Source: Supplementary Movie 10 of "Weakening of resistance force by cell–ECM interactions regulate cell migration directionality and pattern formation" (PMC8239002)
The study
The authors culture normal human bronchial epithelial (NHBE) cells with and without surrounding extracellular matrix (ECM) and use microfabrication, optical tweezers and mathematical models to study how cells and the ECM affect each other during cell migration.

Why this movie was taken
It belongs to a pair of movies of dispersed, individual NHBE cells, one without and one with a gel cover. This is the one with the cover: the cells sit on a culture dish and are overlaid with growth factor-reduced Matrigel, a laminin-containing ECM gel. No drug or genetic change is described. It is a single grey-scale panel that appears to be phase contrast, with no fluorescent marker. Live images were taken every 5 min on a Keyence BZ-X700 microscope with a stage-top incubator. The printed clock, read as hours:minutes, runs from 0:05 to 26:50. No scale bar is visible in the supplied frames.

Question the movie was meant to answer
How do individual cells move and behave over time under a Matrigel cover, and does their movement affect the surrounding ECM or other cells?

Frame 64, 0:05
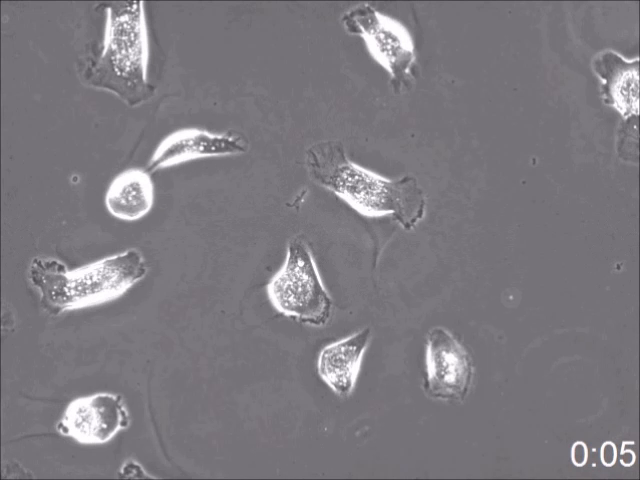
These are normal human bronchial epithelial cells, the kind that in the airway sit on a laminin-rich basement membrane and crawl out to close wounds. Here they are held between a culture dish and a Matrigel cover, so they can engage matrix above as well as below. In crawling epithelial cells generally, actin polymerization pushes out a lamellipodium, integrins grip laminin or other ligands, and myosin II contraction pulls the body forward and releases the rear. The same traction can drag, deform or remodel a soft gel, and the experiment asks whether migration leaves such effects and whether other cells feel them.

At the start, about ten cells are scattered, mostly without contact, and already attached and active. Several have thin, ruffled lamellae at both ends of an elongated body, suggesting competing fronts and no settled direction; others are wedge-shaped, with a broad edge opposite a narrow tail. One cell is round and phase-bright, so thick and poorly spread, perhaps preparing to divide or weakly attached, and it touches a spindle-shaped neighbour. Faint curved lines run beside some cells through otherwise empty space; they could be gel creases, matrix strands or retraction fibres. A single frame cannot show movement or gel displacement.

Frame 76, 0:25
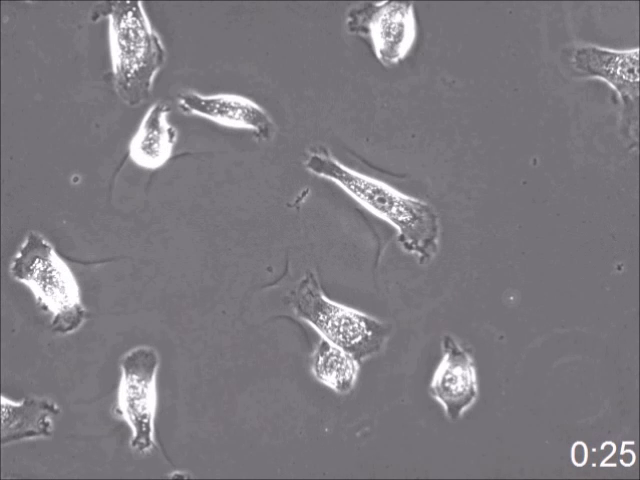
The cells migrate fast and repolarize within minutes, so adhesion under the gel is evidently turning over quickly. The long central cell, which had two competing fronts, narrows one into a tail by 0:20 and broadens the other; Rac-driven protrusion has probably won at that end while myosin contraction dominates the opposite one. The round cell separates from its spindle-shaped neighbour by 0:10, then becomes teardrop-shaped and crawls about one body width, so it was not committed to mitosis.

The wedge-shaped cell rounds up, runs into a smaller neighbour by 0:20, then extends a new lamella away from it while still touching. That resembles contact inhibition of locomotion, though one encounter cannot prove it.

Moving cells leave curved lines along their former edges or behind their rears, and some hold their place after the cell has gone. Such placement favours matrix creased or parted by passing cells, though membrane retraction fibres remain possible. None yet clearly guides another cell.

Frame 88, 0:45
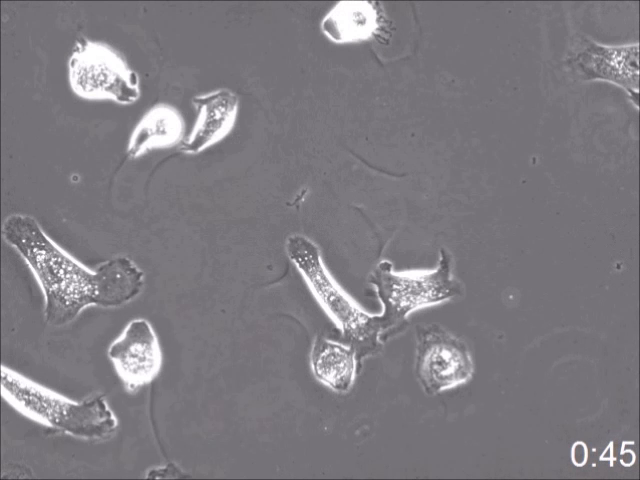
The cells cycle through protrusion, tail release and recoil, and their outlines survive in the gel after they leave. The long central cell stretches, then by 0:35 has released its tail and balled up; by 0:40 it touches a neighbour, and by 0:45 it respreads against it. The dark lines that flanked it stay put, so at least these cannot be tension-bearing fibres tethered to the cell. They look more like creases or the walls of a channel parted in the Matrigel. The line beside the lower-left cell supports this: it was there at 0:05, before that cell covered its upper part, and as the cell rounds it is uncovered in the same place rather than drawn out by a retreating rear.

The teardrop cell meets its spindle-shaped neighbour at 0:30; they part by 0:40 and both reorient, consistent with contact inhibition of locomotion, although by 0:45 they lie close together again. Each now points a narrow process at the end of an existing line, and the topmost cell extends fingers toward its own vacated outline. Matrix tracks may therefore be guiding protrusion, but this could equally be a tail left attached or chance. The left cell opens a third lamella, so its polarity is still unsettled.

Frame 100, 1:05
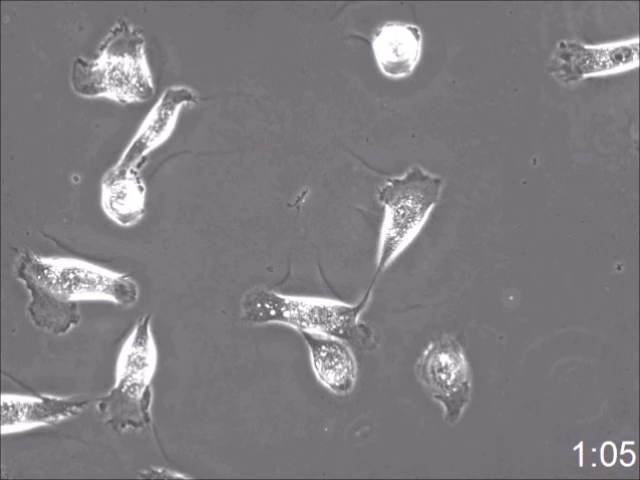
The cells keep contracting and repolarizing, and one now crawls back into space it had made itself. In the upper-left pair, the teardrop cell slides from 0:50 into the lane between two existing lines and by 1:00 has rounded up there. Those lines outline the path it left as it crawled away during the first 25 minutes, so it returns along its own trail to within a body width of where it began. A parted channel probably offers less resistance, though adhesive residue could also draw it back. The spindle-shaped partner then elongates along one of these lines and touches the teardrop cell by 1:05.

Contact redirects cells as well: the cell above touches this pair, then separates and spreads lamellae on its far sides. In the centre, the cell that was long at the start is now the right-hand one. It drives a broad front away while its tail thins to a thread still stuck to the former wedge-shaped cell, now the long one, so adhesion there outlasts the reversal. That long cell swings around, leaving two lines flanking its vacated arm, as channel walls would.

The lower-left cell reverses, making its former rear the front, while the line beside it stays put.

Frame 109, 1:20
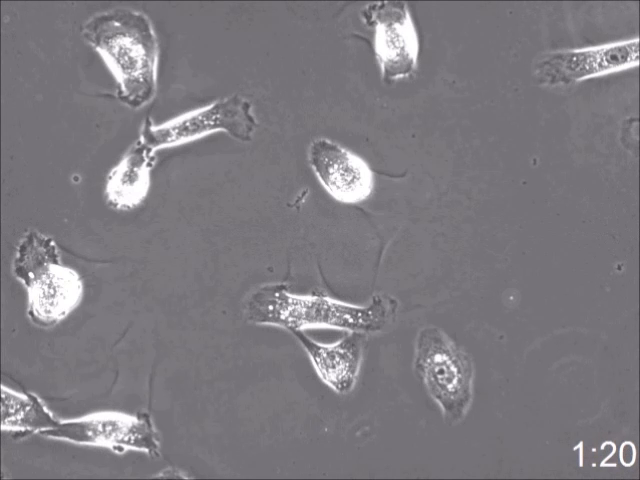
Rear release now drives the fastest movements, and one uncovered mark shows how durable the lines are. By 1:10 the right-hand central cell has snapped its tail free of the long cell and recoiled; it then extends a front to one side and crawls away. Its departure bares a forked line, but the fork is not a cast of this cell: it lay in the same place during the first 20 minutes, before the cell moved over it. A mark that survives being covered and pulled across fits a lasting change in the Matrigel. Only the lower stem is new, running where the tail had been, and could be a retraction fibre.

The lower-left cell likewise releases its pointed end and rounds up against its neighbour, leaving lines around its former body. By 1:20 it elongates with a ruffled front facing away while still touching, again consistent with contact inhibition.

The elongated cell of the upper-left pair swings its front into the lane between two older lines and widens it there, strengthening the guidance idea without excluding contact repulsion. The three-lamella cell collapses, keeping one front beside an existing line.

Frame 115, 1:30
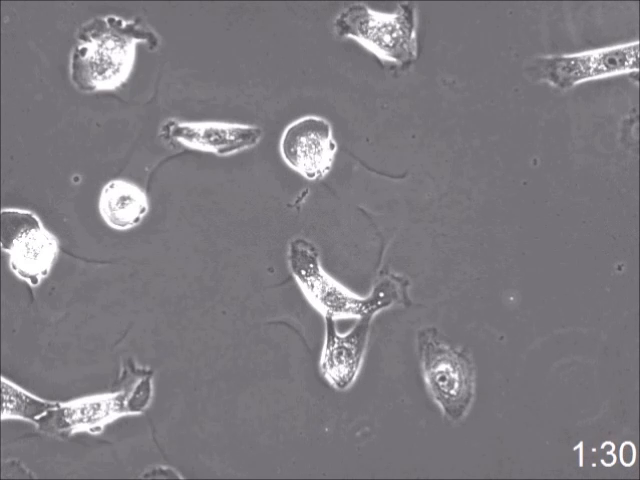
The long central cell, the former wedge, gives a second case of a cell re-entering its own space. By 1:25 it has withdrawn its side arm, and by 1:30 it has pushed a new one between the two lines that have flanked an arm it vacated earlier. This suggests that Matrigel, once parted, stays easier to invade, though adhesive residue could also attract it. The newly vacated side is marked by another curved line. The lower-left cell similarly turns its front alongside an existing line.

The upper-left pair's link is drawn into a thin neck at 1:25 while the lower cell protrudes away from its partner; by 1:30 they have parted. The lower cell loses that front and rounds up, so release did not produce lasting polarity. A curved line still spans the gap; it could be an imprint or a leftover fibre. Small rounded protrusions on this cell and on the neighbour's rear resemble blebs, probably reflecting high cortical contractility. The upper wedge-shaped cell releases its tail, contracts and respreads away from the pair.

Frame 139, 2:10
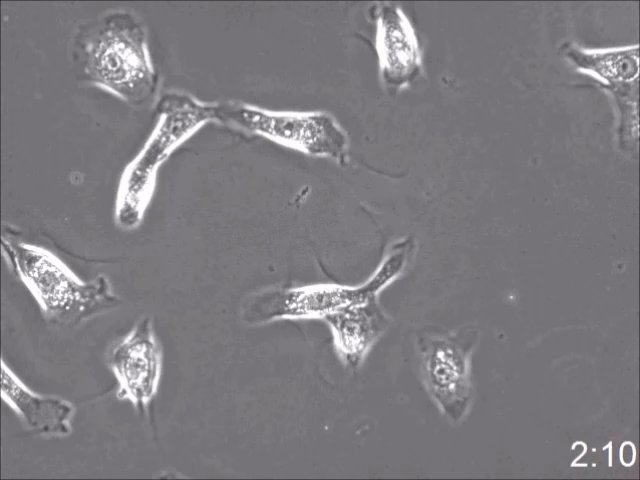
The cells now repeatedly reuse space they vacated, strengthening the case that parted Matrigel acts as a track. The long central cell swings its upper-left arm down by 1:50, leaving a line at its former position, and extends the arm between two older lines. Its right-hand protrusion shrinks, then re-extends by 2:05 into the lane noted earlier, reaching further as a narrow arm.

The rounded cell of the upper-left pair barely moves until 1:55. Its former partner closes the gap, extending an arm back beside the curved line between them and touching it by 2:00; the rounded cell then elongates against it. The partner has meanwhile kept contact with the cell on its other side, forming an apparent three-cell chain. Contact here therefore does not simply repel.

The lower-left pair separates by 1:35, leaving a curved line. The neighbour returns with its front pointing along that line; the path may be mechanically easier, but adhesive residue or a slack retraction fibre remains possible. The left cell streams downward and then turns its lamella sideways, after approaching another cell without clear contact.

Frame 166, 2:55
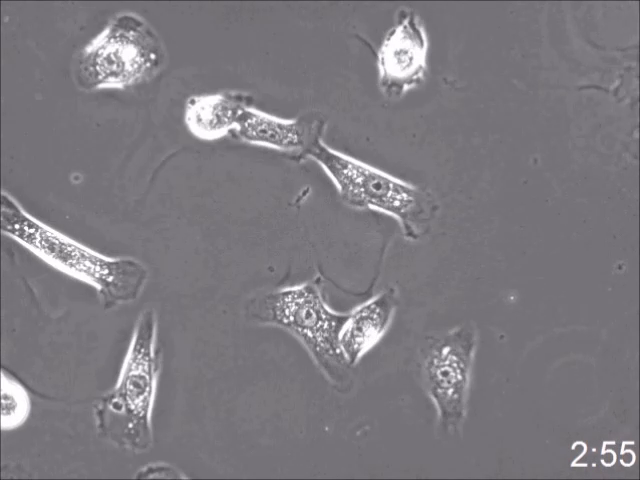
The cells give their best sign yet of reusing space in the Matrigel. The left cell fills the lane beside its old line by 2:15, recoils out of it by 2:35 to reveal that line in place, and by 2:55 has re-elongated into it. A mark that survives occupation and vacancy fits a parted or creased gel better than a retraction fibre, though adhesive residue remains possible.

The upper-left chain partly moves as a train. Its right-hand cell thins its link to a thread by 2:25, then advances along the heading of an older line; the middle cell follows and touches its rear by 2:45. The third cell abruptly contracts into a ball against the middle one, leaving a curved line.

The central cell withdraws its right arm by 2:25. Later, as it and its companion shift, a line retains the pair's concave edge, and the chain's leader nears that line's upper end.

The cell at the lower-left margin has rounded since 2:35, either contracting or entering mitosis; no division is visible.

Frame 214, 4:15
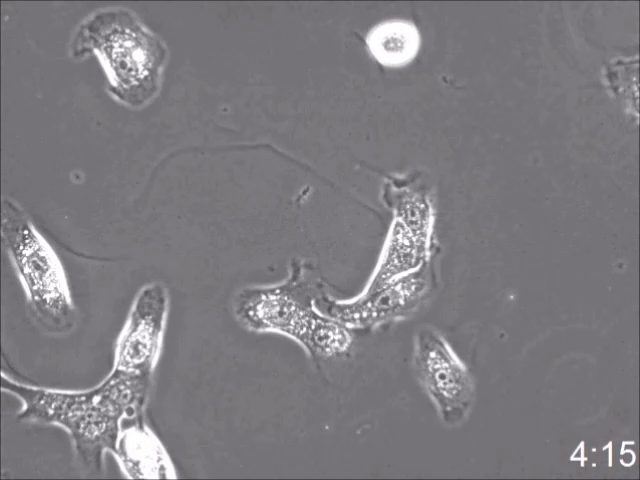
The cells now gather into groups, and the upper-left chain gives the best example so far of several cells following one path. Its leader advances along the line that joined its front to the central pair; by 3:20 it has reached the pair and contracted into a blebbing ball, then elongates against it. The middle cell joins it by 3:35 and the last by 3:45, its rear released and rounded. A nearly continuous line now traces their route, as expected of a parted gel, although cell-cell pulling could equally have drawn the followers along.

By 4:15 these five cells still cohere, so contact is again not simply repulsive; cadherin junctions probably hold them together. The central cell also pushes an arm toward an old line.

The lower-left margin cell stays smooth and round until 3:20, then respreads and joins its neighbours. By 4:00 two pale nuclei lie in its place, so it probably divided, partly beyond the edge of the field. The upper-right cell is smooth and round from 3:55 and lengthening by 4:20 in the same way, while the lone upper-left cell keeps switching fronts without travelling far.

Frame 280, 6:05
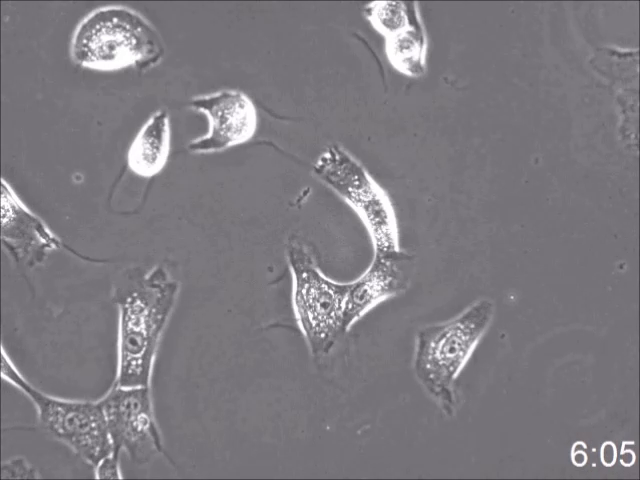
The cells now show the clearest evidence yet of path reuse: two leave the central cluster in succession along the line their group made on arriving, travelling it in reverse, and a third starts to follow. The first extends along it by 4:35, breaks free by 5:10 and nears its far end by 5:25. The second follows, detached by 5:45; the third extends the same way by 6:05 but is still joined to the cluster. Because the first two migrate after separating, cell-cell pulling cannot explain their route. Parted Matrigel probably offers low resistance, though deposited adhesive matrix could also guide them: MDCK cells on fibronectin without any gel also turn back toward ground they have visited [PMC8257581]. At the end of the line the first cell rounds up and then backs out, leaving a U-shaped outline.

The left cell slides along its old line into its neighbour by 4:35, opens a lamella facing away, thins its link and recoils into a ball by 5:45; the line remains in place.

The rounded upper-right cell was in mitosis: it cleaves by 4:25, and by 4:55 the two daughters, each with its own nucleus, are respreading while still joined.

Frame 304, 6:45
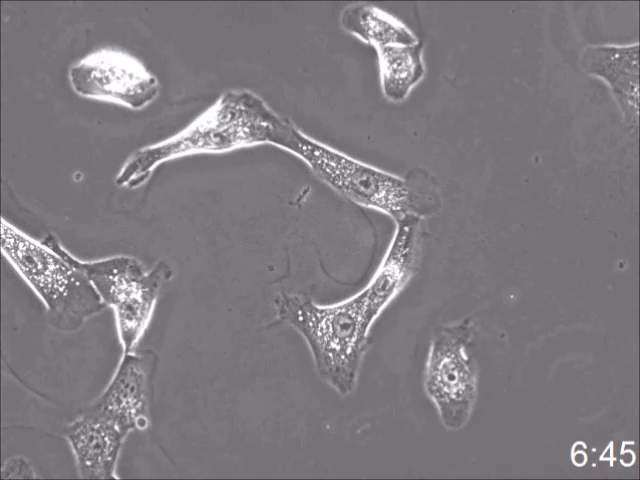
The cells keep travelling through space already opened in the Matrigel. The first cell finishes backing out of its U-shaped outline and meets the second by 6:15. They pack so tightly that their boundary is lost, but the elongated body at 6:45 appears to contain two nuclei, so both are probably still there. From 6:25 this pair pushes a narrow arm back into the empty U, and its forked tip stays between the old walls. The third cell reaches the pair along the shared line by 6:40, restoring a continuous chain, while opening a broad lamella at its other end.

The central cells shift outward and leave their former concave edge marked behind them.

The left cell meets the lower group's upper member by 6:35. That neighbour then sends a process back along the left cell's old line, so one cell's track may guide another, although contact or adhesive residue could also draw it. Its link to the cells below narrows to a neck.

The mitotic daughters flatten and respread, still joined.

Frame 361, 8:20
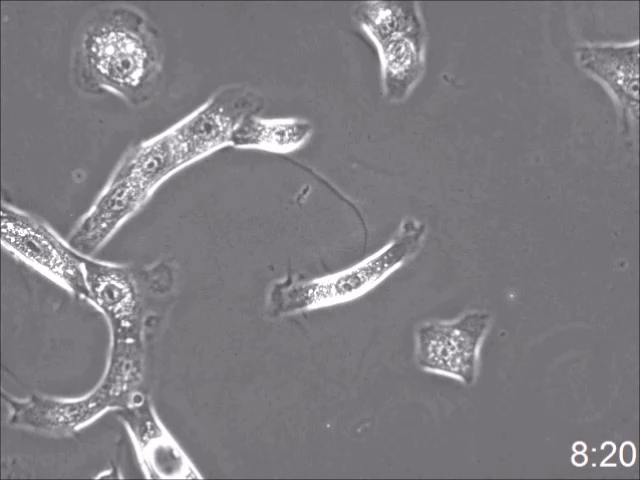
The chain now pulls away from the central pair and migrates as a compact file, and the Matrigel keeps the shape of its inner edge. The fourth cell joins the file: its rear thins to a thread on the fifth by 7:45, has let go by 8:05, and recoils against the third by 8:20. Its links to both neighbours were drawn thin, so traction through cell-cell junctions probably helped pull it along. A long arc stays behind where the chain's concave edge had been. Its lower part lies near an older line that the cells had re-covered, so they may have reused or redrawn that crease.

The file's front passes the end of the old U by about 7:35 and touches the left group by 8:20; tracks therefore ease migration but are not required.

The left group's neighbour parts from the lower cells by 7:00, then rejoins, and the group forms an arch around open space. The freed fifth cell narrows into a spindle across the arc's lower end.

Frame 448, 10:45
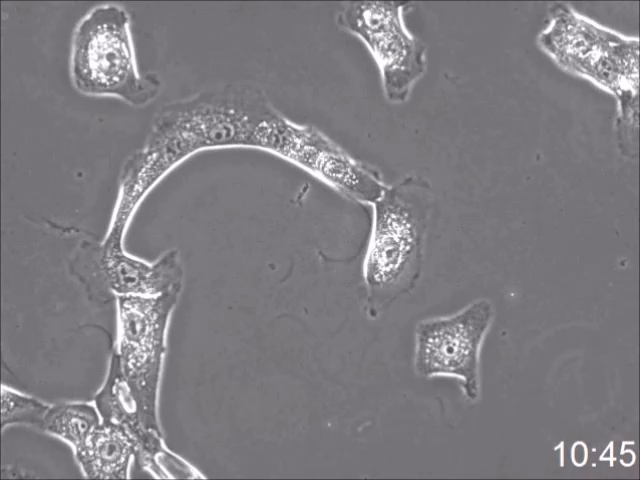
The file reverses and extends back along the arc left by its own inner edge, the strongest evidence in this stretch that a shape pressed into the Matrigel guides later cells. One cell in the file is smooth and spherical at 8:30, lengthens by 8:55, and by 9:20 two pale bodies with indistinct nuclei take its place, so it probably divided without leaving the file. The former rear then becomes the front, and by 10:45 its advancing concave edge has covered most of the line and met the fifth cell.

That cell repeatedly leaves and returns to the arc's far end. When it moves off at 9:05 it exposes a hook; at 9:55 it bends into the same curve, and at 10:20 the hook is bare again. A taut retraction fibre would straighten, so a creased or parted gel wall fits better, though adhesive residue may help.

The file's other end stays joined to the left group, which straightens into a column, so most cells now form one continuous strand. Cell-cell adhesion probably holds it together while the gel shapes its path. The lone cells mostly change shape in place.

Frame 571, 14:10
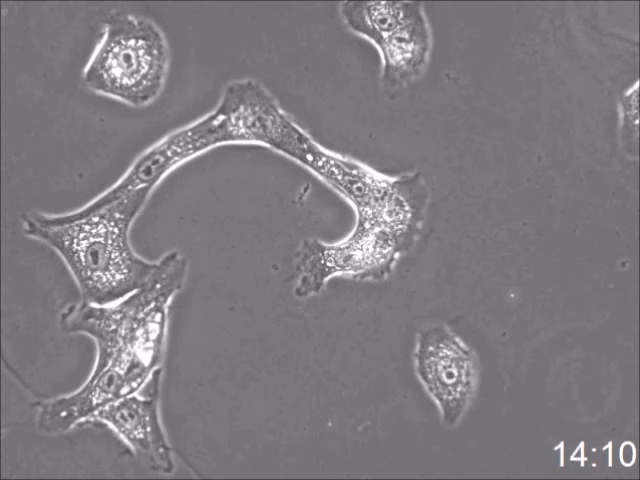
The file breaks, then rebuilds itself along its own imprint, as expected if separated cells are guided back by a mark in the Matrigel. Its left end is drawn thin and parts from the column by 11:50, but a fresh lamella touches the column again by 12:05. At 12:25 the file snaps in the middle, probably because contraction toward both ends overcame the junction, leaving a blebbing cell at the top of the arc and a compact cluster at the far end. A curved line bridges them where the inner edge had been. It stays curved as the cells recoil, unlike a taut fibre, though a slack fibre or adhesive residue remains possible. By 13:00 the cluster sends an arm up the line's lower end, the apex cell then extends down it, and by 13:35 the gap is closed from both sides.

The cluster's end cell balls up at 13:35 but respreads by 14:10, extending into the old hook region; contraction seems likelier than mitosis, with no division resolved. The lower-left cells draw in from the margin, leaving another long line behind.

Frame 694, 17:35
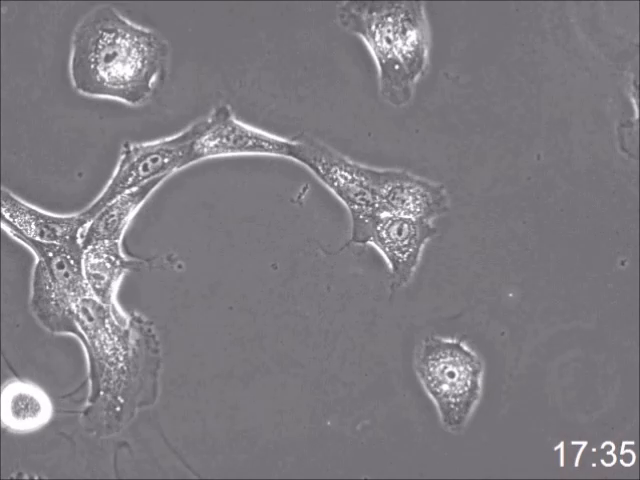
The cells now hold together as a branched strand and exchange positions within it, so the multicellular shape outlasts any one cell's place in it. The arch's inner edge stays smooth while lamellae ruffle mainly on its outer side and free end. That edge probably combines contractile tension between adhesion sites with the shape of the gel.

In the left column, the companion of a vacuole-filled cell extends along the long line left at the margin, again reusing a track. The vacuole-filled cell slides down past its neighbours and has left the field by 16:25, and lines remain once this region empties. The column's upper end sends an arm outward to the left by 15:55.

The free end reaches downward, forks, then draws back by 17:35, leaving a short curved line. A column lamella withdraws to a thin, beaded process, probably a retraction remnant. A cell at the left margin, elongated at 17:10, collapses within minutes and is a smooth, phase-bright sphere from 17:20 to 17:35, tethered to the column by a fine fibre. Mitotic entry is the likelier reading, though strong contraction can look similar.

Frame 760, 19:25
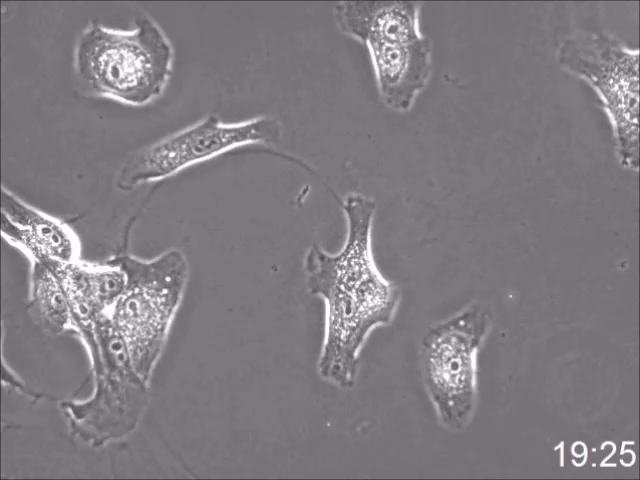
The strand breaks into three, and the curve of its inner edge outlives it in the Matrigel. By 18:30 the cell at the top of the arch has separated from the right-hand cluster, probably because opposing contraction overcame their junction, and a thin curved line bridges the gap. By 18:45 the apex cell has sent a forked front along and away from the line; by 19:05 that front has turned outward, yet the line stays bowed beneath it, almost exactly where a bare line crossed the top of the arch at 12:35. By 19:25 the cell has also detached from the column, exposing another stretch of line, and the cluster has pushed a narrow arm to the bridge's lower end. Persistence without tension favours gel shape, though a slack fibre or adhesive residue is not excluded.

The column's cells reshuffle into a compact group with broad lamellae on its inner and lower sides.

The round margin cell was in mitosis: between 17:35 and 17:40 one sphere becomes two adjoining bodies. One daughter spreads a lamella toward the column by 17:50, while the other stays compact until about 18:15.

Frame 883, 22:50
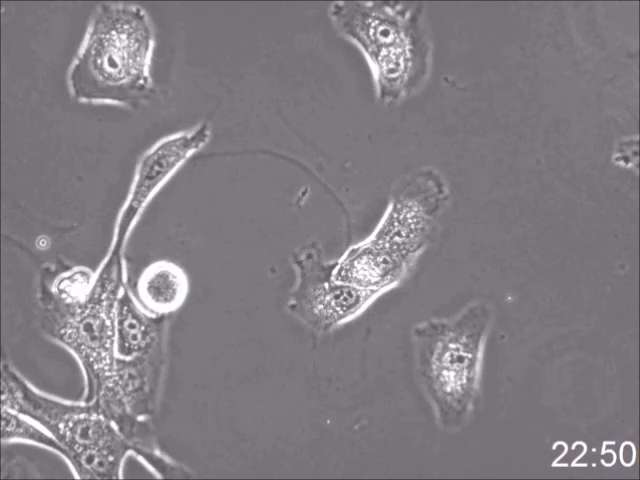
The Matrigel now appears to guide single cells along a bare imprint from both sides. The detached apex cell slides along the arch line by 20:00 and joins the right-hand cluster by 20:35, contracted at its tip. By 20:50 the column has also withdrawn, and the whole curve is empty, with a hook exposed at its end. A tense fibre should straighten or recoil when released, so a crease or parted channel fits better, although adhesive residue remains possible. From 21:40 a column cell advances along the arch's left limb, and by 22:50 its body lies between that line and the apex cell's outer trace, its tail drawn thin but still joined.

The column has fused with the lower-left cells by 20:00, and the strands enclose smooth-edged openings, probably through junctional tension and gel constraint. One cell is round from 20:50, and two neighbouring cells replace it by 21:40, so it may have divided. Another is smoothly spherical at 22:50, probably mitotic. On the column's flank a third body has been small, bright and granular since about 20:15 without cleaving, and may be a dying cell. The cluster reorients, pushing its broad lamella away from the arch.

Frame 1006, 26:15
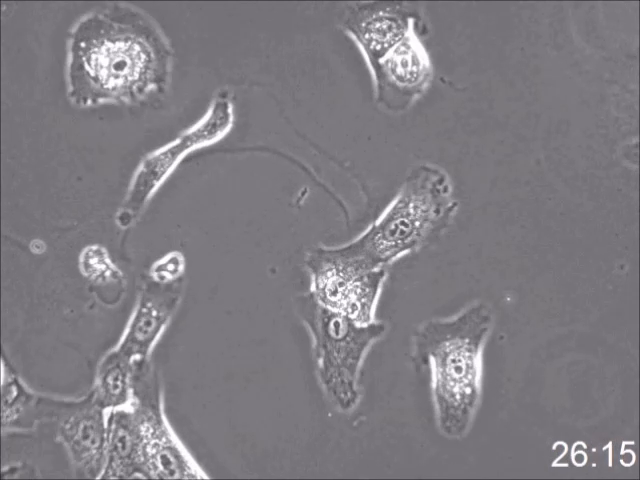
The arch imprint now carries a cell out and back, and that cell divides beside it. The advancing column cell breaks free by 23:05, leaving a stub of its tail on the left limb, and is compact at the apex by 23:10. It reaches the right-hand cluster at 24:00, leaving paired lines like channel walls, then returns while blebbing by 24:35. It is spherical at 25:10, and two round daughters replace it by 25:40, so this was mitosis. By 26:15 they have spread in tandem down the left limb, their shared body following the curve. Parted Matrigel may give newborn cells a ready axis, but daughters elsewhere also respread along retraction fibres into their mother's footprint [PMC7614879].

The spherical column cell also divides, cleaving by 23:10. The column draws a process to a thread at 24:00 and recoils by 24:25. It leaves behind the shrunken granular body, which then stays in place, apart from surface blebs, and is probably dying; a rounded fragment also pinches from the retreating tip by 24:50. The curved line stays. By 26:15 the column has re-extended toward the arch, while the right-hand cluster stays joined and sends a lamella downward.

